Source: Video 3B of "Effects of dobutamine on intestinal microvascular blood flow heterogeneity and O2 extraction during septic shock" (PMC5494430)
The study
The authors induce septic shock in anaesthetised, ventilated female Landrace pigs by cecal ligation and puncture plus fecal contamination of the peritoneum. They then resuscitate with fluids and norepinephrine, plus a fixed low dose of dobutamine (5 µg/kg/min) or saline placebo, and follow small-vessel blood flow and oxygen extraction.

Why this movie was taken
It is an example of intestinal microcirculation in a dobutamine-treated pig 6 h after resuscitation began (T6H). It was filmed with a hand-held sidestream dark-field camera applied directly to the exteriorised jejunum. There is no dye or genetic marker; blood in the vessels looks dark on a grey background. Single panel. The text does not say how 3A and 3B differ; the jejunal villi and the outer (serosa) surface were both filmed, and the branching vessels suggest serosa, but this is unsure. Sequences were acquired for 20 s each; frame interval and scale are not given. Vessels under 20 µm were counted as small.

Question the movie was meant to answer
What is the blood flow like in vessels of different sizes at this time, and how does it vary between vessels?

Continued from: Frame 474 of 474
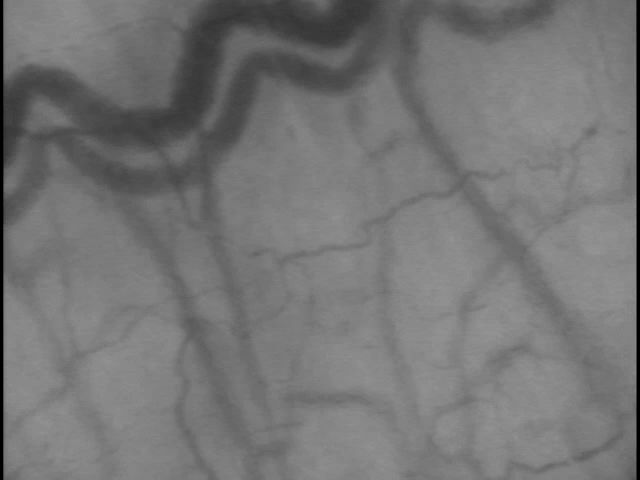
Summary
Jejunal microvessels carry red cells, whose haemoglobin absorbs the camera's light; normally arterioles distribute blood, capillaries exchange oxygen and venules drain. Here wide, winding vessels sit beside straighter branches linked by near-capillary vessels, in what is probably the serosa: the companion clip 3A shows villi and this one none. If 474 frames span 20 s, a frame lasts about 42 ms.

Red-cell trains flow through the traced fine vessels almost throughout, each in its own direction. Their speeds rise and fall together over about 4 s (slow in frames 83-139 and 200-226, faster in 140-200 and 235-285). A dense column enters a sparsely filled lower-right vessel near frame 308 (13 s) and advances steadily inward. The wide vessels keep packed columns and roughly steady calibre. The wall slides throughout, jerking at frames 227, 235, 286 and 442; focus and motion blur explain many apparent fadings.

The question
The movie answers this for fine vessels and only partly for wide ones. The cross-vessel and oblique vessel are fastest, at about two fifths of a wide-vessel width per frame (roughly 10 widths/s). The winding vessel and one loop into the cross-vessel's bend run at about three quarters of that; a second loop into the same bend, the hairpin and the lower-right column run at about a quarter or less. Flow is thus continuous in most of these vessels but uneven, with three- to fivefold differences between close neighbours of similar calibre. No traced vessel stays clearly stalled. Straight branches carry coarse streaks toward the wide vessels, as draining venules would; one wide vessel shows movement too, but packed columns leave its speed uncertain and its companion's direction unread. So I cannot rank wide against fine vessels. Without a scale, absolute speeds are unknown, and without a placebo or baseline clip at this site no dobutamine effect can be judged.

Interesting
First, the lower-right vessel fills behind a sharp front moving about a twelfth of a wide-vessel width per frame, after its sparse cells had probably drifted the other way until about frame 255. I am sure of the front and less sure of the reversal. It may be a connecting capillary whose direction depends on small pressure differences at its ends. In sepsis, capillaries without flow at one moment may be perfused minutes later (PMC3224481). Longer, stabilised recordings with labelled red cells would test how often this happens.

Second, vessels running in different directions slow and speed together, with a period of about 4 s. This suits a shared upstream pressure swing, perhaps from the ventilator; the slow loop does not follow it. Recording airway and arterial pressure alongside would test it.

Third, the hairpin often moves less than the wide vessels it crosses: about half as far in frames 61-83 and a third in 200-226, yet nearly as far in 373-404. It probably lies in a separate, superficial layer held by the probe. Depth-resolved imaging of the same site, with probe force recorded, would settle this.

